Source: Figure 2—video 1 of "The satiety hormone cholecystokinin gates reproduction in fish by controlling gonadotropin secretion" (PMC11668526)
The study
The authors ask which brain signals control the two separate pituitary cell types that make the hormones LH and FSH. They use receptor mutants, hormone measurements, and calcium imaging of the pituitary in live fish and in dissected heads.

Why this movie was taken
It is a check on the live-fish preparation, not a calcium recording. For in vivo imaging, an adult zebrafish is anaesthetised and immobilised, the pituitary is exposed from its ventral side by removing part of the jaw and a slice of the palate lining, and water flows constantly over the gills under an upright two-photon microscope. This fish was injected with dextran blue, a tracer used here to show the blood; the signal appears cyan. There is one panel, with 60 frames. The fish line, frame interval, playback speed and scale are not given for this movie, and no clock or scale bar is seen in the frames supplied.

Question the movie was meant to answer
What is the state of the blood circulation in the exposed pituitary of a fish prepared this way?

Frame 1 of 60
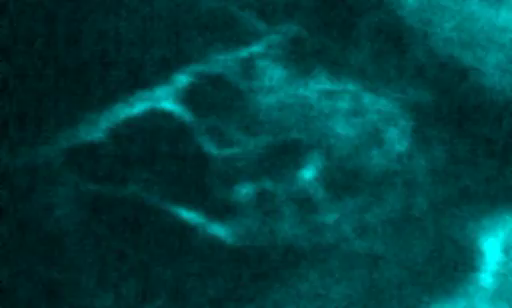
The plasma of this fish carries dextran, which fills the vessels supplying and draining the exposed pituitary and leaves the cells between them dark. In teleosts generally, hypothalamic axons run directly into the gland, and LH and FSH cells release their hormones into a dense capillary bed whose endothelium is fenestrated. That blood also brings oxygen and steroid feedback, so calcium activity recorded in a living fish means little if the surgery has stopped perfusion. The coming frames test this: red cells exclude dextran, so in moving blood they should pass as shifting dark gaps within the labelled plasma.

At this moment the tracer has reached the gland. A well-filled vessel runs along one margin and branches into a thinner one that curves around unlabelled tissue, and a shorter segment is filled on the opposite margin. Compact bright spots deeper in the gland are probably vessels cut across by the optical plane. The hazier signal through the gland body probably comes from capillaries too fine or too far out of focus to resolve, although dextran that has leaked through fenestrations or damaged vessels could look the same. Filled vessels show that dextran was delivered at some point after injection; a single frame cannot tell whether blood is still flowing.

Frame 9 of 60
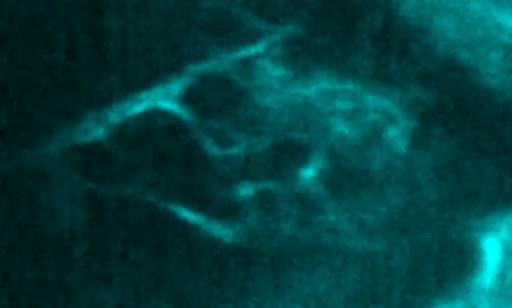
Blood is moving slowly through the marginal vessel. Brighter plasma patches and dark gaps shift together along its lumen, from the outer end toward the branch, while the vessel's outline stays put. A dark gap in the outer stretch and a brighter patch near the branch can each be followed over several frames, at roughly a tenth of the vessel's width per frame. Red cells, alone or clustered, displacing plasma are the likely cause of the gaps. The gland itself drifts far more slowly, so tissue movement does not easily explain this. Without a frame interval, the true speed is unknown.

The finer vessels keep their plasma label and layout, but no gap can be followed in them; their small flickers are no larger than noise. Part of the haze in the gland body resolves into small loops around dark patches, which supports a capillary mesh wrapped around endocrine cell groups. The large unlabelled areas inside the gland stay dark, but outside it, beyond the opposite-margin vessel, the tissue toward the gland body begins to brighten. Dextran spreading outside vessels or a slow change of focus could do this. One correction: the two compact spots extend into thin strands, so they are probably short stretches of branching capillary passing through the plane rather than simple cross-sections.

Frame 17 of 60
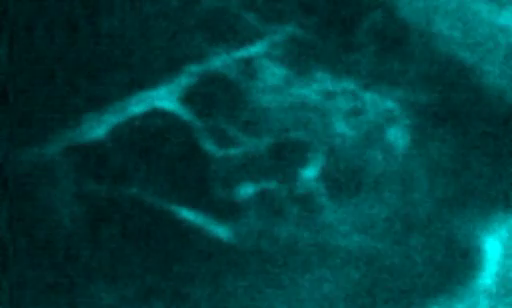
Blood keeps moving along the marginal vessel in the same direction. A brighter plasma patch that had been approaching the branch passes it around frames 11 and 12, stands out just beyond in the continuing vessel, then fades as its surroundings even out. The pattern advances by roughly a tenth to a fifth of the vessel's width per frame. This stretch therefore carries blood from its outer end toward the branch and at least a little beyond it, as a feeding vessel would, although nothing here marks it as artery or vein.

The branch's two limbs enclose a small unlabelled island and appear to converge beyond it. The limb nearer the gland body is faint, but its contrast is steady once neighbouring frames are averaged, so its flicker is no evidence of passing cells. Similar dark gaps sharpen in the gland body, which strengthens the case for capillary mesh. The large unlabelled areas inside the gland stay dark. Outside it, the brightening continues beyond the opposite-margin vessel and its edge advances away from the gland body toward the outer end, so leakage into surrounding tissue or a focus change remains in play.

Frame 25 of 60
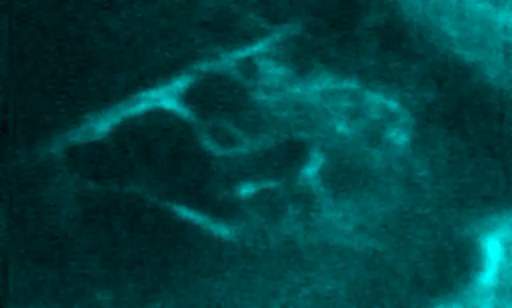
The marginal vessel continues to carry slow blood toward the branch. Its unevenness is a travelling pattern: darker streaks between brighter patches move along the lumen by about a tenth of its width per frame and reach the branch in turn. Red cells or clusters carried in plasma would produce this, whereas a fixed clot would not. The branch, the opposite-margin vessel and the deeper strands show no trackable gaps, so flow in them is either too fast for the frame rate, too uniform in label, or absent; these frames cannot say which.

The two limbs of the branch now form a clearer closed ring around their unlabelled island, probably a small capillary loop around endocrine tissue. A deeper capillary segment and the strand leaving its neighbour gain contrast, while the opposite-margin vessel slowly loses it. Such smooth, opposite changes probably mean that the focal plane is moving through the gland. The tissue outside the opposite-margin vessel also keeps brightening toward its outer end, while the large unlabelled areas within the gland remain dark.

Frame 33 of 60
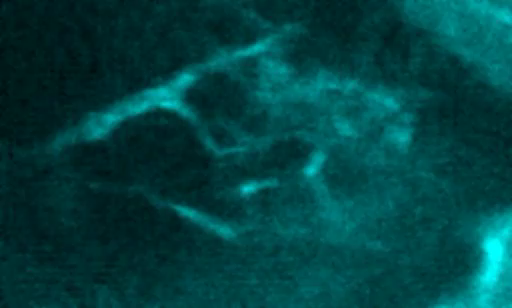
Blood still travels along the marginal vessel toward the branch, at slightly under a tenth of the vessel's width per frame. Another bright plasma patch gathers just past the branch, and farther out the label becomes mottled with dark patches that also move branchward. Repeated patches passing through a fixed outline are what red cells displacing plasma would produce.

The capillary loop persists; its faint limb nearly disappears once, but only in a frame with noise across the whole field, so this says nothing about flow. By the end a thin strand can be seen running from beyond the loop toward a deeper capillary segment, which suggests that the two belong to one network. The other deeper segment continues to sharpen as the opposite-margin vessel fades, again fitting a slow focus shift.

Outside the gland, beyond the opposite-margin vessel, the brightening spreads farther toward the outer end. It forms a smooth front without vessel-like detail, so it could be dextran spreading through tissue fluid or a sloping labelled layer coming into focus. The gland's large unlabelled areas remain almost unchanged.

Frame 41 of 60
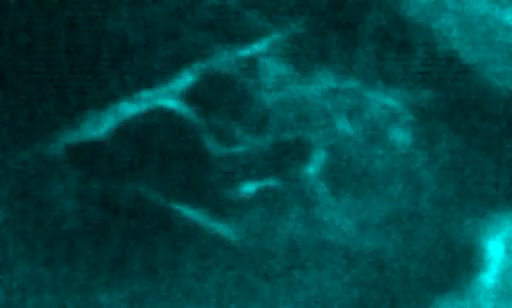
Plasma patches and dark gaps can be followed especially well in the marginal vessel during these frames. One bright patch in the outer stretch and another near the branch both move branchward by roughly a tenth of the vessel's width per frame, with a dark gap following the second. The pattern keeps its shape as it moves, so probably red cells travel in loose clusters rather than singly. The mottling is thus blood passing through, not a trapped clot.

The capillary loop and the strand linking it toward a deeper segment remain, with no change beyond noise in the loop's fainter limb. The opposite-margin vessel loses more contrast and its thin extension weakens slightly, while one deeper segment brightens. A continuing focus shift explains both more simply than constriction of one and filling of the other.

The brightening outside the gland now reaches the tissue at its outer end and surrounds the far side of the opposite-margin vessel. The large unlabelled areas inside stay much darker, so whatever brings label there has not filled them. This is a progressive change, and leakage from surgically damaged vessels cannot be excluded.

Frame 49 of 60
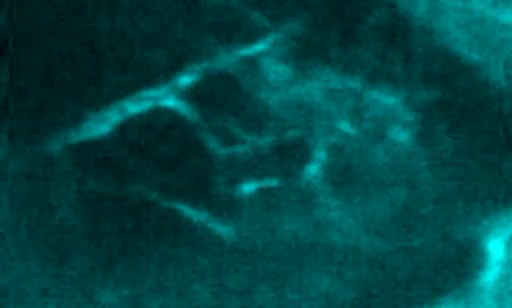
Blood in the marginal vessel is still advancing toward the branch, but probably more slowly than before: the best-defined patches move less than a tenth of the vessel's width per frame. A dark gap forms across the vessel just past the branch, and the plasma beyond it condenses into a compact bright patch. The darker streak between brighter edges upstream belongs to the same moving pattern, so red cells in the lumen explain it better than noise. Slowing would matter for the preparation, but these few patches cannot show whether total flow has fallen.

The loop's fainter limb and the thin extension of the opposite-margin vessel show only small fluctuations around a steady or slowly falling contrast, so they do not demonstrate blockage and recovery. The deeper segments remain bright.

Outside the gland, brightening continues along the opposite margin and is now strong at the outer end, whereas the large unlabelled areas within the gland have barely risen. The vessels stay patent, but the surrounding tissue is not unchanged: slow leakage or a shifting focal plane must account for it.

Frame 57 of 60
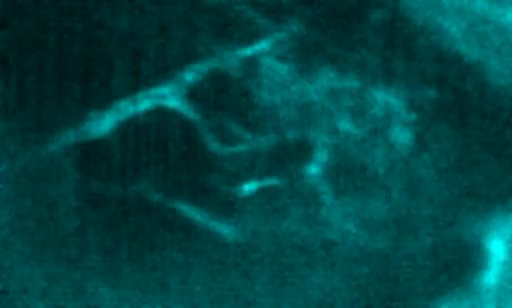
The marginal vessel remains filled and its pattern of plasma and dark gaps is still shifting toward the branch, though its speed is hard to read here. Just past the branch, a compact bright patch is cut off from the plasma behind it by a dark gap, then stays almost in place and fades instead of travelling on. Red cells slowing or collecting at this narrowing could hold it there, but a bend of the vessel coming into focus would look similar. Upstream, a dark streak between brighter edges changes texture from frame to frame. A column of red cells along the middle fits, and the earlier moving gaps support it, but two streams or two adjoining vessels remain possible.

The gland body finishes with sharper strands and darker gaps, supporting capillary mesh, although the focus shift probably contributes. The capillary loop and its connecting strand persist.

The brightening outside the opposite-margin vessel begins to level off after reaching the tissue beside the marginal vessel's outer end. The gland's large unlabelled areas have risen only slightly, so the gland now stands out as a darker area against that side.

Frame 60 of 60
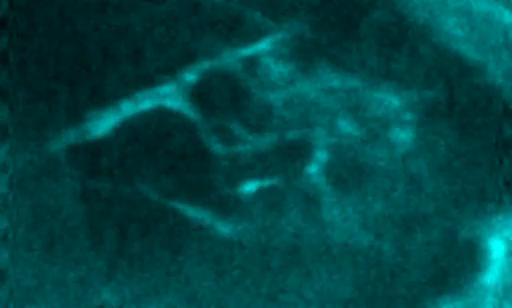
The gland ends the movie with its main vessels open and plasma-filled, and with blood having visibly moved through one of them. These last frames are too few to measure speed, but the marginal vessel is still unevenly filled and a faded bright patch sits just past its branch. The strand beyond the capillary loop now reaches almost to the beaded deeper segment, clearer than when it was first noticed, which strengthens the view that they form one network. The segment's two beads stay in place, so they are probably bends or junctions rather than travelling plasma. The strand leaving it is uneven, but its contrast has changed little, so its patchiness is no sign of flow.

An unlabelled patch beside this segment stands out, probably endocrine tissue bordered by capillaries. The large dark areas inside the gland remain unfilled, whereas tissue outside the opposite-margin vessel has brightened strongly and levelled off. The preparation therefore keeps an open vascular bed with slow directional movement in the marginal vessel. Flow in the capillaries, oxygen delivery and the source of the outside haze are not settled here.

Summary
Dextran marks the plasma of the vessels that supply and drain this exposed pituitary; cells and red cells exclude it. In teleosts generally, this blood collects LH and FSH and brings oxygen and steroid feedback. No clock is shown, so times are frame numbers.

At frame 1, a marginal vessel and its branch, two deeper capillary segments and a vessel on the opposite margin already carry plasma. The branch shows two limbs around an unlabelled island within the first few frames, and by about frame 33 a strand beyond them runs toward a deeper segment, suggesting one network. This layout persists. Inside the marginal vessel, however, bright plasma patches and dark gaps travel from its outer end toward the branch and a little past it, by about a tenth of the vessel's width per frame and probably more slowly late on.

Two slower changes run through the movie. The opposite-margin vessel loses about 40% of its contrast while one deeper segment roughly doubles, probably because the focus shifts. Outside the gland, beyond the opposite-margin vessel, haze spreads from beside the gland body to the outer end: signal there rises about 1.8-fold and, at the outer end, about 2.3-fold, then levels off.

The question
The movie answers it partly. Blood is moving in at least the marginal vessel: its gaps and patches can be followed over many frames within a fixed outline, in one direction, far faster than the tissue drifts. Focus drift alone would not easily do this. The true speed is unknown without the frame interval and scale, so normal and sluggish flow cannot be told apart.

The other vessels stay open and plasma-filled, but no moving gaps can be followed in them. This does not show stagnation, since fast cells or uniform plasma would leave no track. The large unlabelled areas inside the gland stay dark (rising about 15% at most), so they show no gross leakage. The tissue outside does brighten progressively, and whether that is leaked dextran or a labelled layer drifting into focus is unresolved. Oxygenation is not measured.

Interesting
1. The haze outside the gland advances as a smooth front and largely spares the gland's dark areas. Dextran escaping from vessels cut during exposure could spread this way; a sloping layer crossing the focal plane could too, and the simultaneous vessel changes make focus shift a serious candidate. Repeated z-stacks, with dextrans of different sizes, would separate them.

2. Blood in the marginal vessel moves as clumps that keep their shape, and a bright patch stalls just past the branch after about frame 51. Slow flow with red-cell clustering is my first guess; a bend coming into focus could explain the stall. Fast line scans with labelled red cells and an endothelial reporter would give true speed, and show whether this is an artery or a vein and whether its flow falls with time after surgery.

3. The gland appears unevenly vascularised in this plane: dense mesh occupies one part, while large areas beside the marginal vessel lack label. In medaka, vessels spread through nearly the whole adenohypophysis [PMC8419251], so these areas may be neural tissue, spaces outside the endocrine gland, or cell groups supplied from another depth. In zebrafish, FSH cells are reported to lie closer to vessels than LH cells [PMC4815020]. A z-stack in fish with both cell types labelled would show which cells border the moving blood.

